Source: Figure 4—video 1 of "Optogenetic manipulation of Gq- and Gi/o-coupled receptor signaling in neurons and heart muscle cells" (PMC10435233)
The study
The authors express light-sensitive animal opsins that couple to G proteins (bistable rhodopsins) in zebrafish larvae, in hindbrain neurons or heart muscle cells, and test what light does to those cells.

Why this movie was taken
It is the example recording for MosOpn3, a Gi/o-coupled mosquito opsin, expressed in cardiomyocytes (myl7:GAL4FF driving UAS:MosOpn3-Flag-P2A-TagCFP; myl7:mCherry is also carried). The larva is 4 days old, lacks melanophores and is held in agarose. Single panel, greyscale, from an infrared camera (acquired at 67 fps); grey level is not a fluorescent reporter, but brightness changes over the heart follow its beating. The heart area gets 520 nm light (0.5 mW/mm²) for 1 s, marked by a green circle. The printed clock runs from about -2.0 to 18.0 s; zero is probably light onset, but this is not stated. No scale bar is visible; the irradiated area was 0.17 × 0.25 mm. The heart is not labelled in the frames.

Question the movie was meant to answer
Does a 1 s light pulse on a heart expressing MosOpn3 change its beating, and if so, how and when?

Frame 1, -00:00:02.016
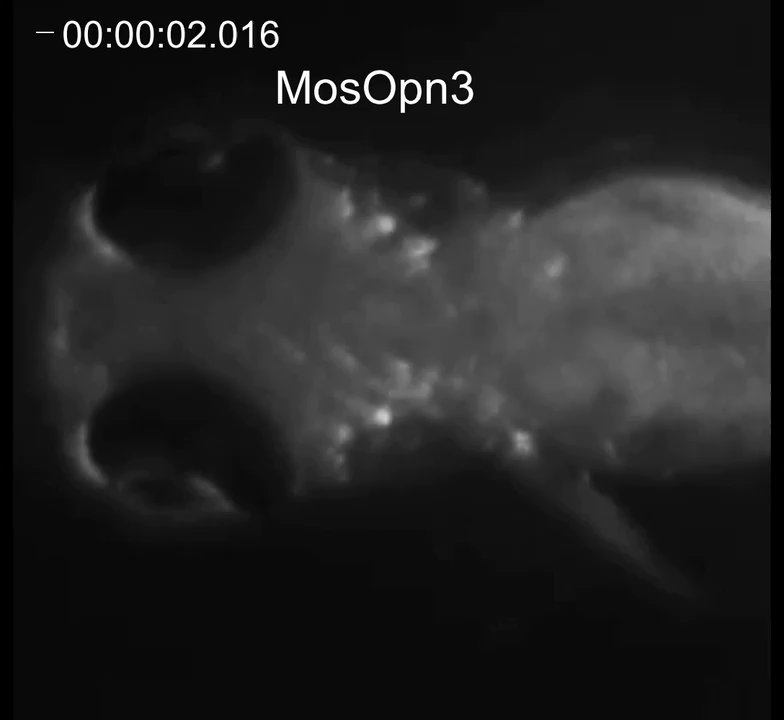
A 4-day-old zebrafish larva carries a two-chambered heart beneath the throat, between the paired eyes and the yolk. In zebrafish generally, pacemaker cells where the veins enter the atrium depolarise spontaneously, usually two to three times a second at this age. The impulse spreads through gap junctions to the atrium and, after a delay, the ventricle, and calcium entry makes each chamber contract. The vagus nerve normally slows this rhythm through Gi/o-coupled muscarinic receptors: Gβγ opens inward-rectifier K⁺ channels, holding cells near the K⁺ potential, while Gαi lowers cAMP and weakens pacemaker drive.

Here the cardiomyocytes themselves carry MosOpn3, so light could trigger that brake without the nerve. Because the opsin is bistable and keeps its retinal after absorbing a photon, its signalling could outlast a 1 s pulse; how long is what the movie can show.

The larva is now in its pre-stimulus state: no light marker is present two seconds before clock zero, and the eyes, one outstretched pectoral fin and the broad body behind the head lie undisturbed. The heart should be in the region behind the eyes, but one still frame cannot reveal its outline or contraction phase, so baseline beating must be judged from the frames that follow.

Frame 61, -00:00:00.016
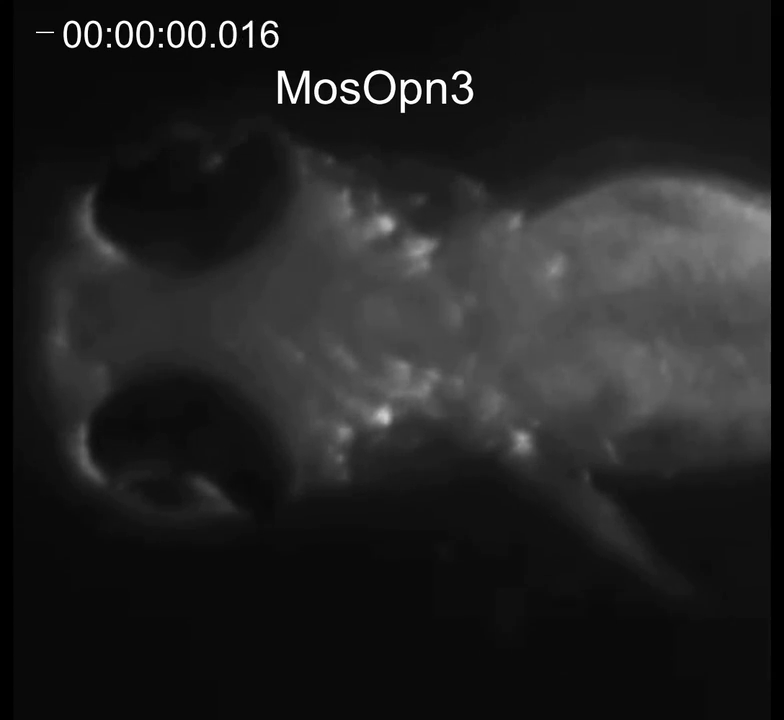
The heart is beating regularly in the dark, giving the baseline against which the light response can be judged. At the ventral midline, between the gill region and the front of the yolk, a small patch of tissue brightens and fades about every 0.23 s, nine times between -1.8 s and clock zero, while the eyes, trunk and pectoral fin hold still. That is about 4.4 beats per second, faster than the two to three often quoted for larvae. A strip of tissue nearer the yolk tends to change the opposite way, as expected if one part of the heart fills while its neighbour empties, although atrium and ventricle cannot be named with confidence in this unlabelled view.

Any MosOpn3 signalling in the dark is therefore too weak to stop or obviously slow pacemaking, and the infrared used for imaging probably lies too far from the opsin's absorption to activate it. No light marker has appeared 16 ms before clock zero, so the Gi/o brake has not yet been deliberately engaged.

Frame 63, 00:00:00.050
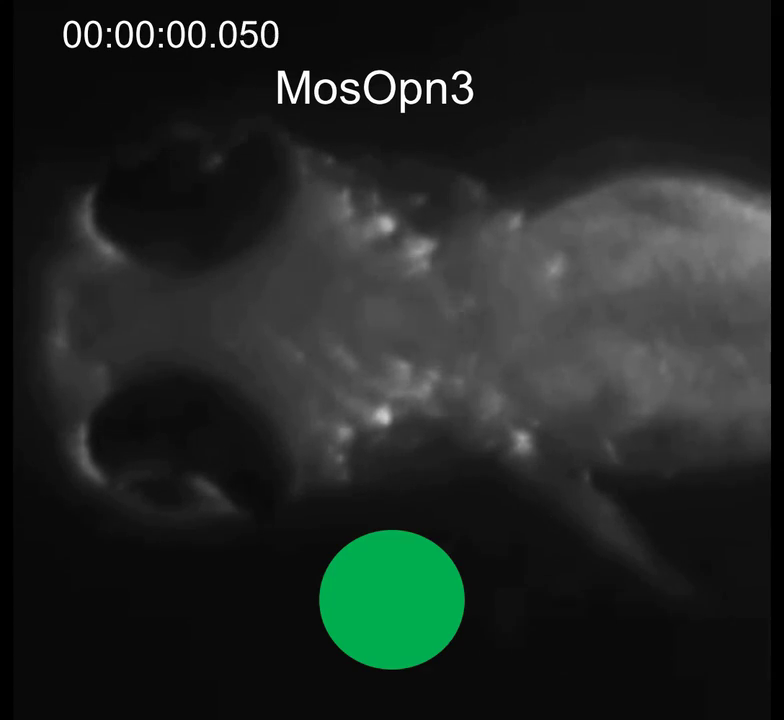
MosOpn3 in the heart is probably now absorbing its first photons. The light marker has come on between 16 ms before and 50 ms after clock zero, which supports zero as light onset. The marker lies beside the larva, so it reports timing and not the area lit.

Light changes the shape of the opsin's bound retinal almost instantly, and the activated receptor then makes Gi/o proteins swap GDP for GTP. Freed Gβγ must still reach and open K⁺ channels; in other hearts, muscarinic activation of these channels typically takes tens to hundreds of milliseconds, and the fall in cAMP is slower.

The midline tissue between gills and yolk differs slightly in brightness from 66 ms earlier, as expected for a heart partway through a beat, but two frames cannot separate continued beating from the start of a pause. The eyes, trunk and pectoral fin stay still, so no startle is visible. No cardiac response can be claimed yet.

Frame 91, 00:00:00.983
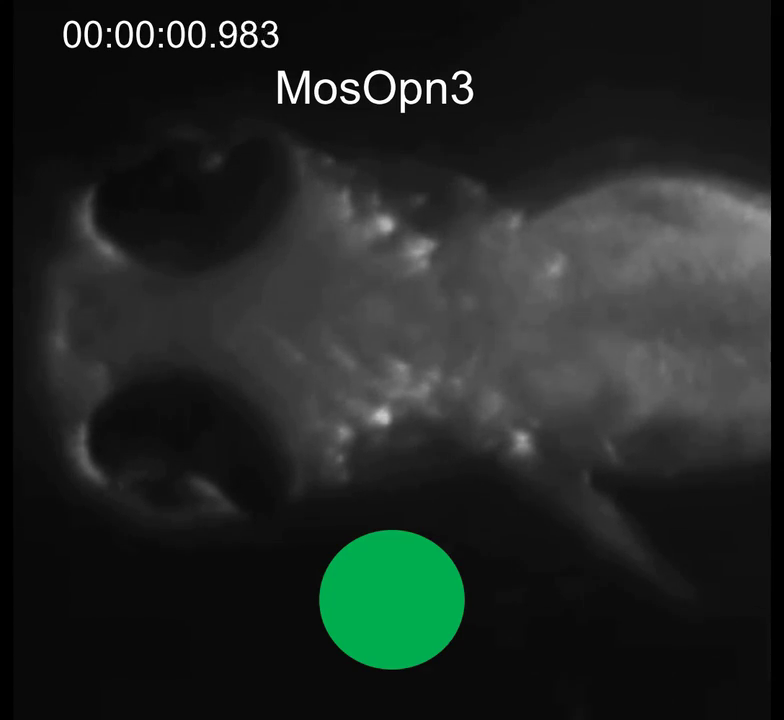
The heart beats on for about the first half second of light and then stops while the light is still on. The bright patch at the ventral midline, between gills and yolk, peaks at 0.25 and 0.52 s, close to the dark rhythm, and fades by 0.65 s. At 4.4 beats per second the next peaks were due near 0.75 and 0.97 s. Neither comes: the tissue only brightens slowly and slightly, as an undriven, filling heart might. Arrest therefore begins between about 0.5 and 0.75 s after light onset, with no clear series of slowing beats first.

Such a delay fits a G-protein route: enough Gβγ must build up to open K⁺ channels and hold pacemaker cells below threshold, whereas a light-gated channel would act within milliseconds. In mouse stem-cell-derived cardiomyocytes carrying another Gi-coupled opsin, beating fell to its minimum 0.8 s after light onset, mainly through these K⁺ channels [PMC8721037]. Which effector acts here is not shown. The eyes, trunk and fin stay still, so body movement does not explain the change. Whether the arrest outlasts the light must be tested in the dark that follows.

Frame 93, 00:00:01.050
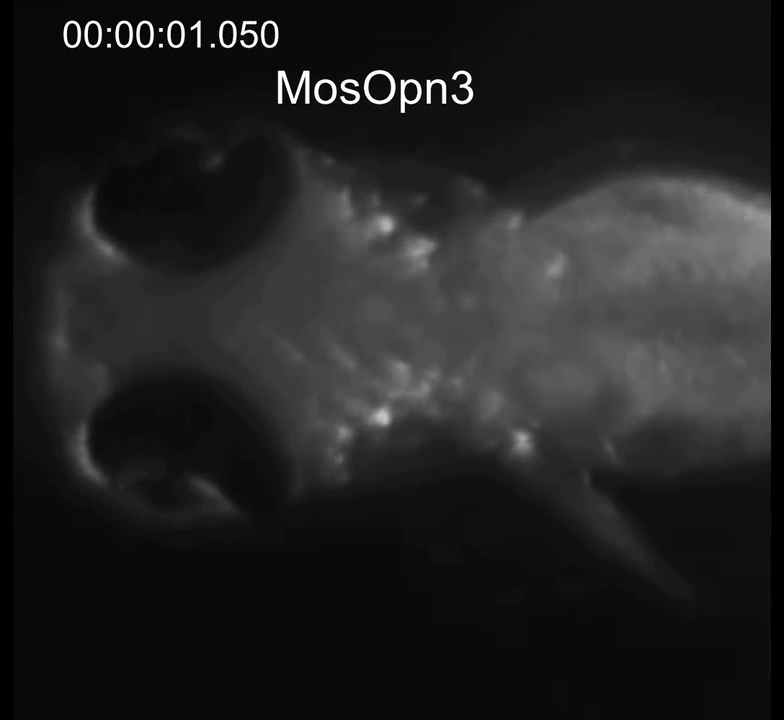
MosOpn3 now has to sustain any signalling without new photons. The light marker disappears between 0.983 and 1.050 s, matching a 1 s pulse that began at clock zero. Light-off need not switch the receptor off: a bistable opsin keeps its retinal, so activated MosOpn3 can probably go on loading Gi/o with GTP until it is phosphorylated and bound by arrestin. Each Gα turns itself off by hydrolysing GTP, but a receptor that stays active would keep replacing it, holding K⁺ channels open and cAMP low.

The heart makes no contraction as the light ends: the tissue between gills and yolk looks almost the same at both times, and no beat has come since 0.52 s, more than twice the normal interval. The pause was therefore established before light-off, so it is not a response to the light going off. How long it persists in the dark will show how slowly the signal decays.

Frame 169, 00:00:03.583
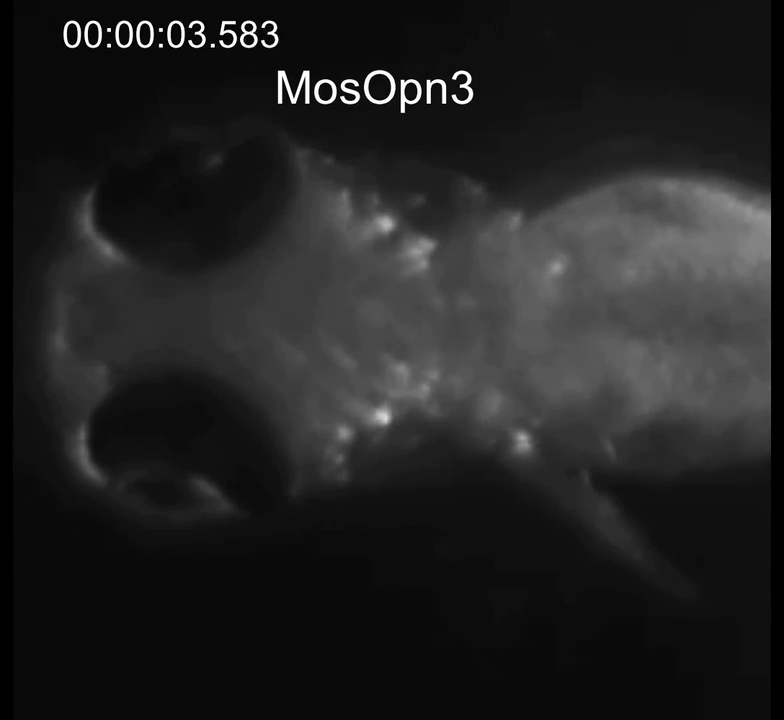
The heart is arrested, more than two seconds after the light went off. From 1.05 to 3.58 s the midline tissue between gills and yolk shows no beat at any time in views 67 ms apart, and its brightness fluctuates less than a tenth as much as before the light. A rhythm near 4.4 beats per second could not hide between views this close.

What remains is a slow, one-way change: a pale band just in front of the yolk brightens, the strip ahead of it darkens, and the oval patch behind it becomes less distinct. Blood slowly filling relaxed chambers, with no contraction to empty them, could do this, though these frames do not show blood flow. In a separate recording from the study, fluorescent chambers of a MosOpn3 heart relax and enlarge over seconds of arrest.

Persistence in the dark fits bistable MosOpn3 continuing to activate Gi/o, probably with Gβγ-opened K⁺ channels holding pacemaker cells below threshold. A slow fall-off of downstream signals could also contribute, and this recording alone cannot separate the two. Whether the arrest is reversible depends on beating returning later.

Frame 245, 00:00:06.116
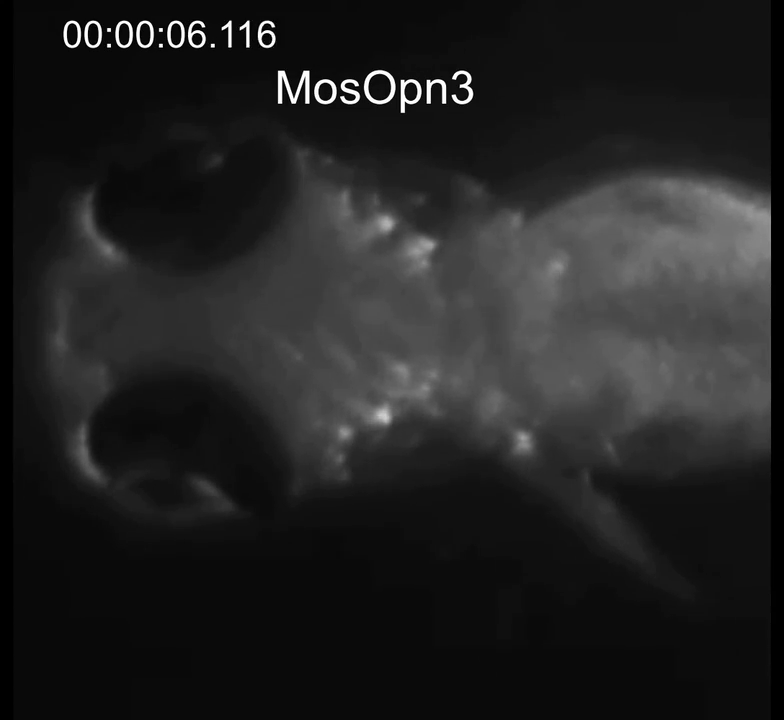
The heart remains arrested, now about five seconds into the dark. From 3.58 to 6.12 s the tissue between gills and yolk never brightens, fades or shifts as it did during beating, and in views 67 ms apart not even an isolated beat is evident. A pale band in front of the yolk and a darker strip ahead of it become slightly clearer, perhaps as relaxed chambers keep filling from the veins.

The longer pause favours MosOpn3 staying active over leftover downstream signal alone. In mouse stem-cell-derived cardiomyocytes, beating slowed by a Gi-coupled cone opsin recovered halfway within about 0.8 s of light-off [PMC8721037], so the machinery below the receptor can switch off quickly once the receptor does. Slowly recovering cAMP could still contribute. In other larvae of this study, pertussis toxin blocked arrest caused by the opsin PufTMT and barium blocked arrest caused by the opsin LamPP. That supports a Gi/o-to-K⁺-channel route in these hearts, but neither test was on this MosOpn3 larva.

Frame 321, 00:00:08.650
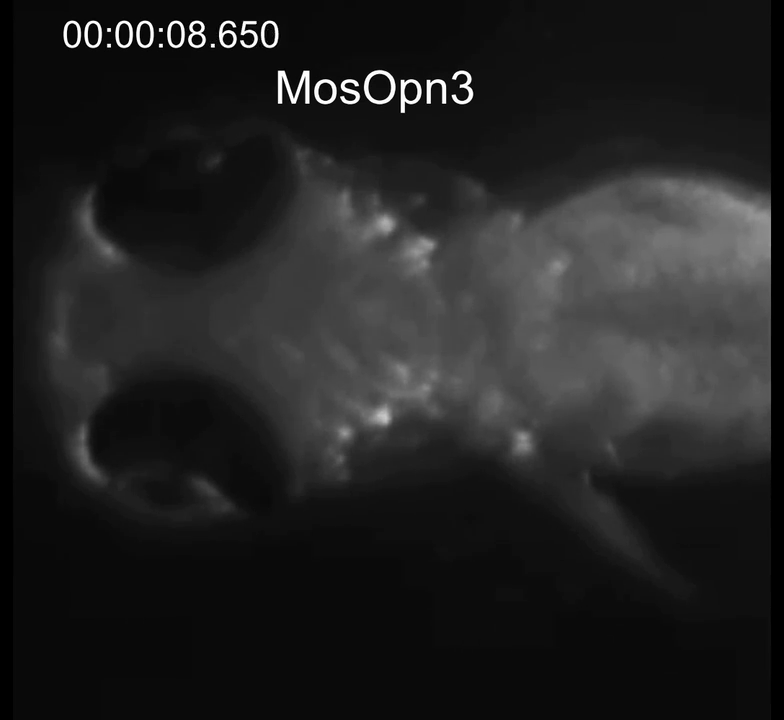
The heart remains arrested, now more than seven seconds after the light went off. From 6.12 to 8.65 s the tissue between gills and yolk stays almost the same in views 67 ms apart, with none of the brightening and shifting seen during beating, so no recovery and no isolated beat is visible.

The slow brightening in front of the yolk, which I attributed to filling, continues at roughly half its earlier pace. If it is filling, the chambers may be approaching a limit: without a pump, arterial and venous pressures even out and little drives more blood into the heart.

The pacemaker cells are probably still held below threshold by sustained MosOpn3 signalling; nothing here newly separates open K⁺ channels from low cAMP. The body shows no visible distress movement, and zebrafish larvae of this age can generally tolerate such a pause because oxygen reaches their tissues largely through the skin.

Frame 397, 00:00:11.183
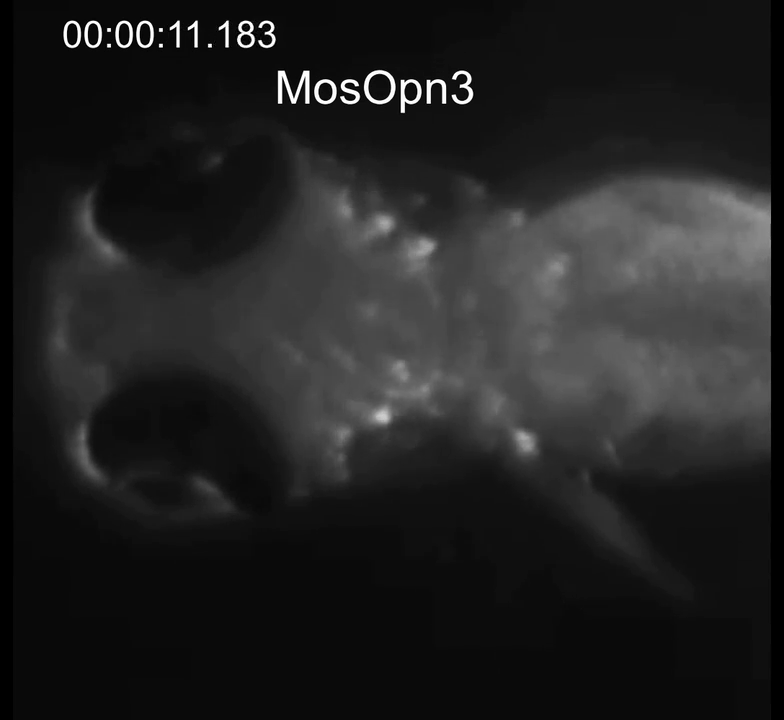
The heart contracts for the first time since the light, about nine seconds after light-off. At 10.25 s the strip just in front of the pale band, which had darkened during the pause, suddenly becomes paler; the midline tissue nearer the gills darkens most at 10.38 s, and both largely return by about 10.5 s. Blood leaving a filled inflow chamber and a second chamber contracting roughly a tenth of a second later would give this order, though the chambers are not labelled. No second beat follows by 11.18 s, so this is a single escape beat, not recovered rhythm. The pause without a beat had lasted about 9.7 s.

As active MosOpn3 is quenched, probably by phosphorylation and arrestin, K⁺ conductance would fall until pacemaker current can just reach threshold once. The spread from one part of the heart to the next suggests conduction still works. Because myl7 drives the opsin in both chambers, working muscle may have been silenced too, and must then have regained excitability.

Skeletal muscle also becomes active: from about 9.5 s the base of the visible pectoral fin and the gills on both sides twitch slightly and irregularly. These twitches occur before and after the midline event without reproducing it, so they do not explain it. Their cause is unknown.

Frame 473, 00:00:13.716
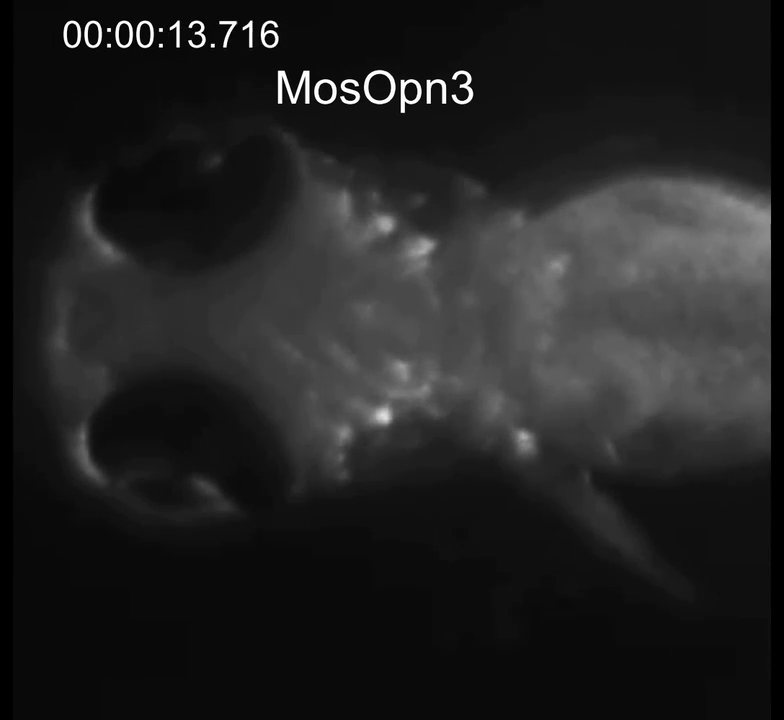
The heart is silent again after its single beat, now almost thirteen seconds after light-off. From 11.18 to 13.72 s the tissue between gills and yolk never repeats the change seen at 10.25 s or the rapid cycle seen before the light. The gills and the base of the visible fin go on twitching irregularly. That is informative: skeletal movement of this size does not by itself produce the midline pattern, which makes the earlier event more likely to be a true heartbeat.

A quiet heart need not mean unchanged signalling. Firing has a threshold, so active MosOpn3 and K⁺ conductance could be declining while the membrane still spends most of its time too negative to fire. One beat followed by more than three seconds of silence fits pacemaker cells drifting very slowly toward threshold, as they would when inward current only just outweighs outward K⁺ current. A rhythm in steady decline of the brake should bring later beats closer together; an ectopic beat or a chance escape need not.

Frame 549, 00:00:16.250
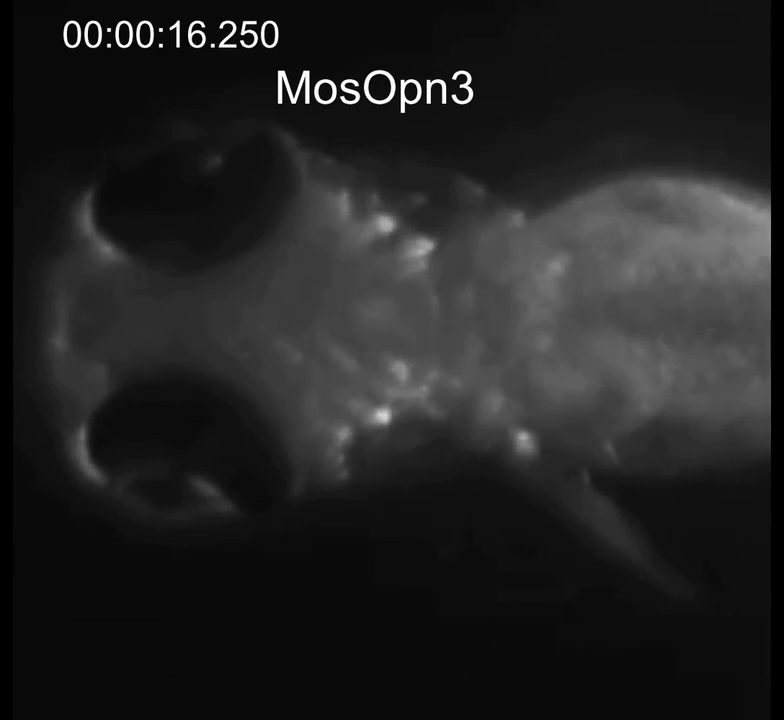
The heart beats a second time, near 13.85 s, and then falls silent again. The sequence repeats the first: a spot between the gills brightens at 13.78 s, the strip in front of the pale band turns paler at 13.85 s, the tissue nearer the gills darkens most at 13.98 s, and most of the change has reversed by about 14.2 s. The eyes and trunk hold still. About 3.6 s separate the two beats. No other beat appears until 16.25 s, when the spot between the gills brightens again and the strip starts to pale, as at the start of the second beat.

The brake is therefore easing but still strong: the heart managed 4.4 beats per second before light, and now one in several seconds. The first silence, about 9.7 s, replaced roughly forty beats. One possible reason it lasted so long is receptor reserve: a 1 s pulse may activate far more MosOpn3 than is needed to silence the heart, so quenching part of that pool leaves Gi/o signalling above the level for arrest. Comparing weaker or shorter pulses could test this; a single light dose cannot.

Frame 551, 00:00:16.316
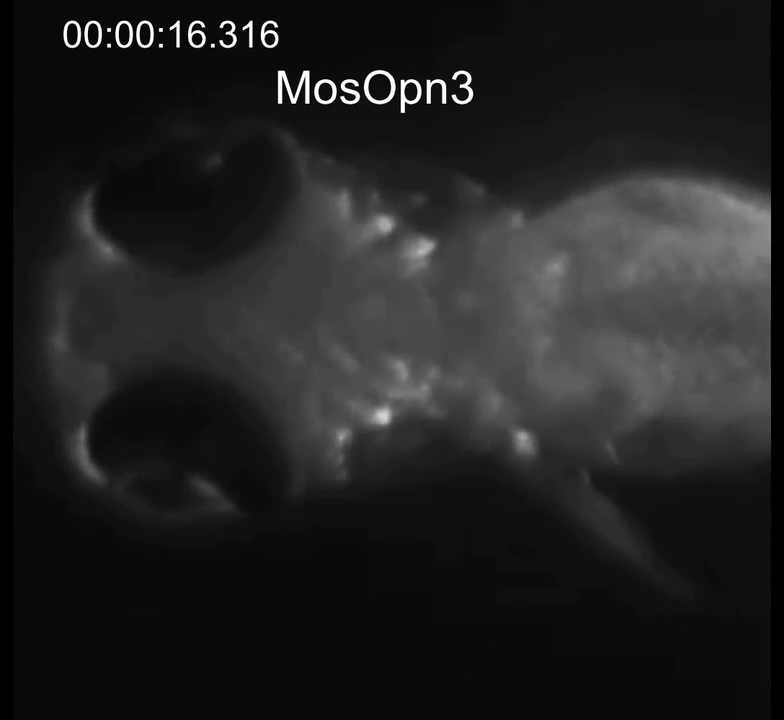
The heart is making its third beat since the light, about fifteen seconds after light-off. In 66 ms the midline tissue between the gills fades while the strip nearer the yolk turns paler, and the eyes, gills, trunk and fin have not yet moved. This is the same pattern, in the same place and order, as the beats near 10.3 and 13.85 s, so a contraction passing from one part of the heart to the next explains it much better than image compression.

About 2.5 s separate this beat from the second, compared with about 3.6 s between the first two. A shortening interval is what a fading brake should give: as outward K⁺ current falls, or cAMP recovers, pacemaker cells need less time to drift to threshold. MosOpn3 need not be fully inactive, since threshold can be crossed while some Gi/o signalling persists, and the interval is still about ten times the interval in the dark. Three beats are few, so the trend is suggestive.

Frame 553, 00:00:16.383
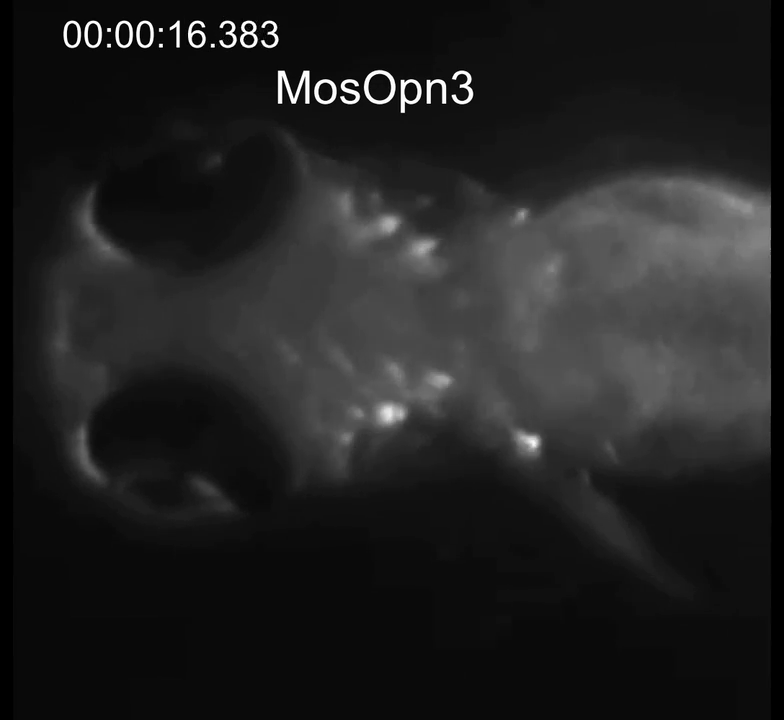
The larva now moves its gill region and shoulder area, so skeletal muscle has joined the heartbeat that began just before. In 66 ms, bright points on both gill sides and at both pectoral fin bases shift toward the tail or change in brightness, while the eyes, yolk outline and extended fin blade hold still. Jaw, hyoid or gill muscles pulling as in a ventilatory or swallowing movement could do this. Larvae of this age can generally make such movements, and low oxygen can drive them, but the frames cannot show whether the cardiac pause did so here.

The third beat had already paled the strip in front of the yolk before any gill or fin point moved, so this movement cannot have produced its start. The tissue nearer the gills is darkest now, as it was about a tenth of a second into the two earlier beats, which fits the same contraction running on. From here the moving gills also shift the midline tissue, so the end of the beat cannot be read. A heartbeat could tug its neighbours, but this spread on both sides fits that less well.

